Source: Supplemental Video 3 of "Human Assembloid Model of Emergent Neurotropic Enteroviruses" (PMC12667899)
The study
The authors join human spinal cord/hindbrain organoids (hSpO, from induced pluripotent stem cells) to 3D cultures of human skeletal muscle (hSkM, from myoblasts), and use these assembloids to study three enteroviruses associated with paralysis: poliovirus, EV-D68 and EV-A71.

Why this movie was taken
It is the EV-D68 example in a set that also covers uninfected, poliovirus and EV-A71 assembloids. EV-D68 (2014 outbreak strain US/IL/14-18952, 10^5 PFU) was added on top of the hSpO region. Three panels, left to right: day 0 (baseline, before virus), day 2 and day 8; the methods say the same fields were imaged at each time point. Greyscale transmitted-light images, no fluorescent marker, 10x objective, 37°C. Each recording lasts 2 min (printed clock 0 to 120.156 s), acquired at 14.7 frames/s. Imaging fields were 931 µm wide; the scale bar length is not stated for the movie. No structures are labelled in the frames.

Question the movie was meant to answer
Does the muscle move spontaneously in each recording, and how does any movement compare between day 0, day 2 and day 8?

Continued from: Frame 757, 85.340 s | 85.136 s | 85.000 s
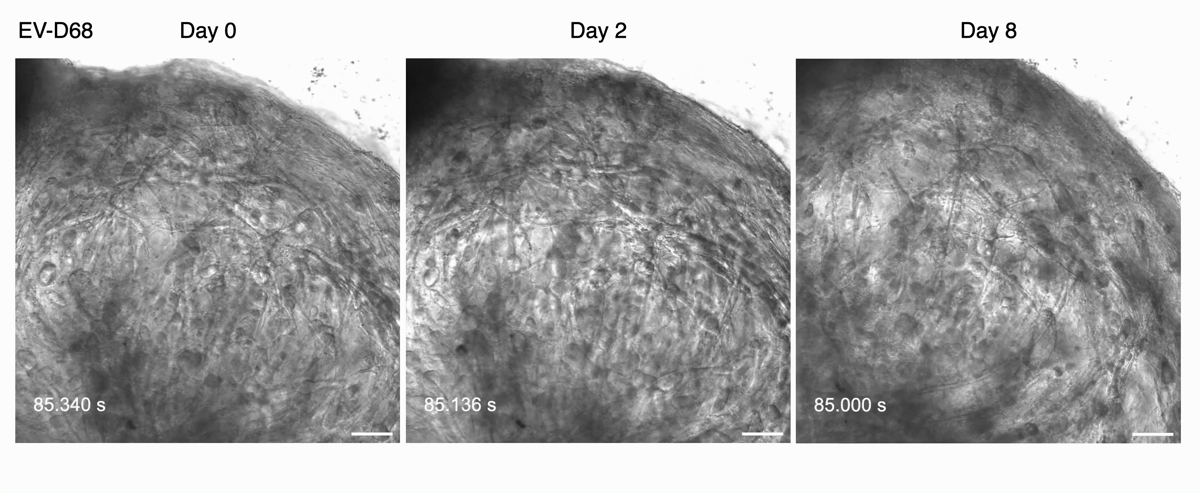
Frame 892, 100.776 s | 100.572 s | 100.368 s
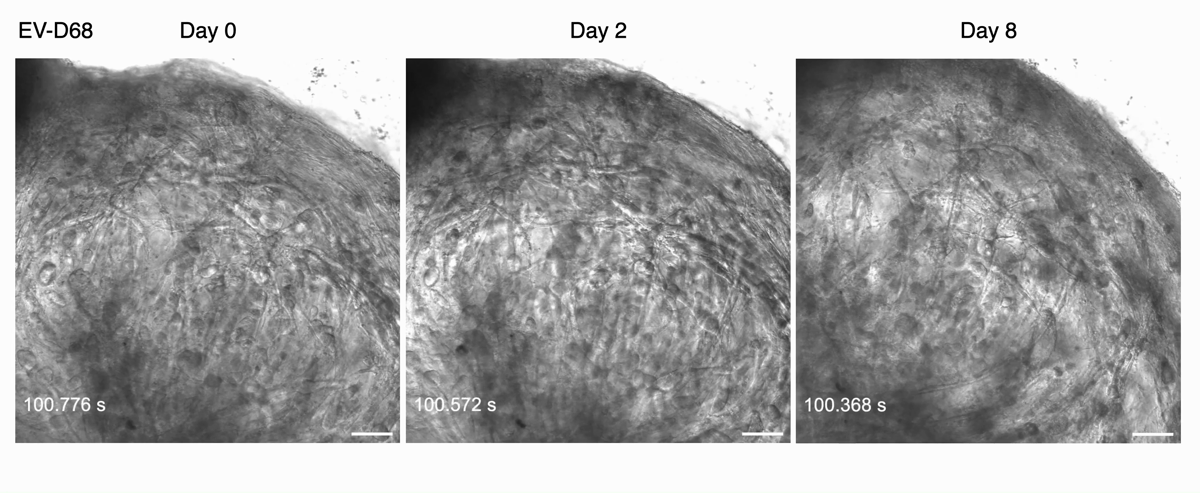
The day 2 muscle goes through one of its most active stretches, with roughly two thirds of the visible tissue moved at some point. The deep interior twitches at 85.4 s, pulls by up to 3 µm near 87.7 s and fires again at 88.6 and 92.5 s. The crossing fibres make their strongest pull so far at 89.5 s, about 1.8 µm, and another at 99.5 s, and fibres under the margin contract at 96.8 s. Each site returns to rest, and their timing remains largely independent.

The day 0 marginal bundle holds a contraction of about 2 µm for roughly a second near 90 s and twitches strongly at 97.5 s, with smaller twitches before 100 s. In both recordings brief twitches alternate with held contractions, the range expected when excitation comes singly or in bursts.

The day 8 muscle shows neither. Its difference from day 0 and day 2 has persisted through 100 s.

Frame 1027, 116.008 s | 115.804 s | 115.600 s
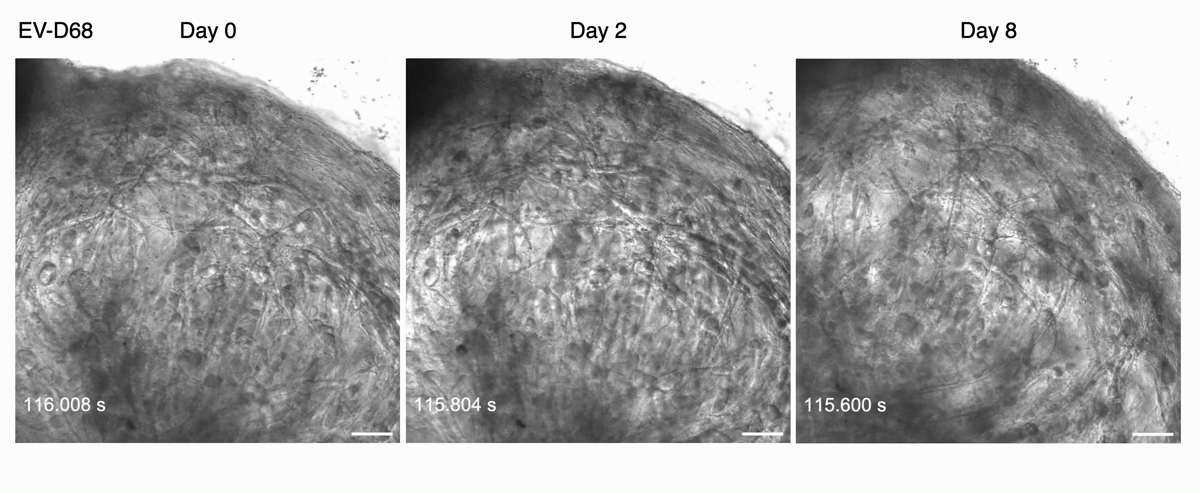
The muscle keeps contracting at day 0 and day 2 as the recordings near their end. The day 0 marginal bundle twitches at 103.6, 110.1 and 113.5 s, by about 1.5 to 1.8 µm. At day 2 the deep interior pulls about 2.5 µm at 105.6 s, with other twitches at 101.6 and 108.4 s, and fibres under the margin contract at 102.5 and 114.9 s.

The same place in the tissue is active on both days. Matched by its landmarks, the day 0 bundle beneath the margin lies within about 20 µm of the day 2 site under the margin, and both are pulled inward. This contractile unit has therefore probably survived two days of exposure in working order.

The day 8 tissue is the same region, turned by about 8 degrees and displaced by roughly 0.13 mm, so this site and the crossing fibres remain in view. Neither moves. The deep interior site active at day 2 has left the field.

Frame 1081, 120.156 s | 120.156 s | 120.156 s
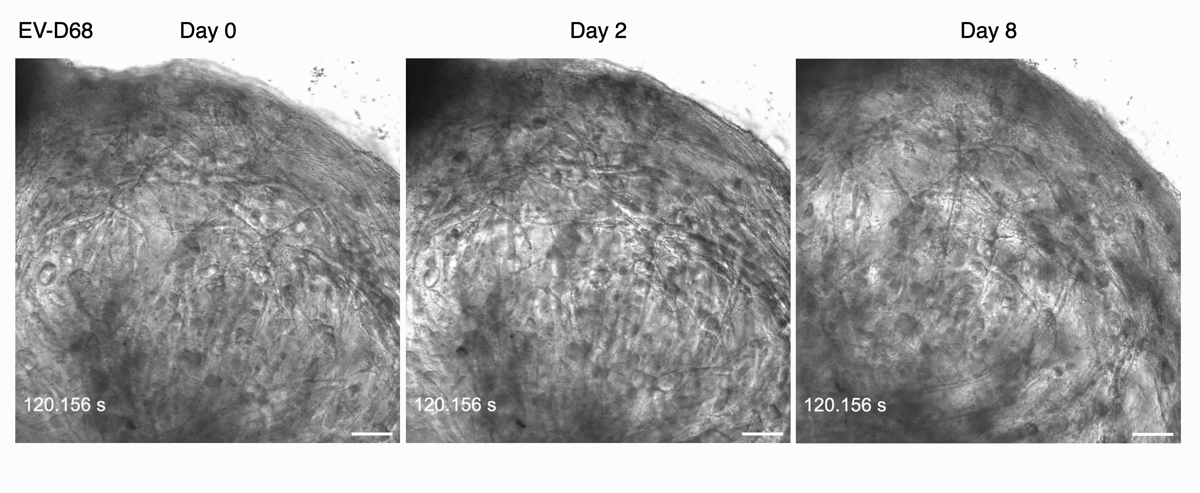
The muscle is still twitching at day 0 and day 2 when the recordings end. The day 0 bundle contracts by about 2 µm at 117.7 s. At day 2 the deep interior pulls at 117.1 s and the crossing fibres at 117.8 s, and the deep interior has begun another contraction, of 2.5 µm or more, when the clock stops at 120.156 s. The picture is then held.

The day 8 muscle has shown no twitch in two minutes. After the opening seconds, no site moved by more than about 0.4 µm, where day 0 and day 2 sites moved 2 to 4 µm. The study's uninfected assembloid is still contracting at day 8, so age alone is an unlikely reason.

Spontaneous contraction was therefore lost between day 2 and day 8 in this field. Motor neurons, their terminals or the myotubes could have failed. In muscle grown without neurons, EV-D68 abolished even electrically evoked contraction by day 7 (PMC12413549), so direct muscle damage is a real alternative to lost motor drive.

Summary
This assembloid joins human hindbrain/spinal cord tissue to human skeletal muscle. In such circuits, motor neurons release acetylcholine, myotubes depolarise and release stored calcium, and actin and myosin shorten the fibres. Movement therefore reports the whole chain, though cultured myotubes can also twitch unaided.

The muscle contracts spontaneously at day 0 and day 2 and is still at day 8. At day 0, one bundle beneath the free margin dominates. It is drawn inward by up to about 2.5 µm while its deeper end moves the opposite way, and it makes roughly 30 twitches in two minutes, mostly lasting about half a second. A second interior group joins after 60 s. At day 2, at least three sites are active, largely independently: under the margin, at the crossing fibres and in the deep interior, where pulls reach about 4 µm and some are held for 1 to 3 s. At day 8, after the opening seconds, no site moves by more than about 0.4 µm.

The three fields show the same tissue. The day 8 view is turned by about 8 degrees and displaced by roughly 0.13 mm, but the day 2 sites under the margin and at the crossing fibres are still in view and do not move.

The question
Yes at day 0 and day 2, and no at day 8. Movement is at least as frequent and widespread two days after EV-D68 was added as before it, and is undetectable by day 8. The measurement picks up shifts of about 0.25 µm. Smaller movements, or tension without movement, would be missed, and compression hides small twitches in the first 2.7 s.

The study's uninfected assembloid still contracts at day 8, while its poliovirus and EV-A71 examples are also still by then. The loss therefore fits infection better than ageing, but each condition here is one field of one assembloid. Movement cannot say whether motor neurons, synapses or myotubes failed. Curare stops spontaneous contraction in other assembloids (PMC12590865), which makes lost motor drive plausible. EV-D68 also abolished evoked contraction in muscle grown without neurons by day 7 (PMC12413549), which makes direct muscle damage plausible too.

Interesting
1. The same site under the margin twitches at day 0 and day 2 and is silent at day 8. A working contractile unit probably survived two days of exposure and was lost later. Confidence is high for the movement and moderate for the cause. Stimulating the muscle electrically or with acetylcholine at day 8 would help separate lost motor drive from muscle failure.

2. The day 2 sites contract largely independently, and some pulls are held for seconds. They may be separate motor units, or groups of myotubes pacing themselves. More active sites at day 2 could reflect early hyperexcitability, further maturation or normal variation. Confidence is low. Calcium imaging with curare, beside uninfected assembloids, would test this.

3. The day 8 tissue has less distinct marginal bundles and a mottled interior, though landmarks from day 2 persist. Injury or remodelling is possible, but focus may differ. The opaque corner mass and oval cell are less evident or missing mainly because the field moved. Confidence in injury is low. Staining for viral capsid, myosin and cleaved caspase-3 beside age-matched uninfected tissue would test it.

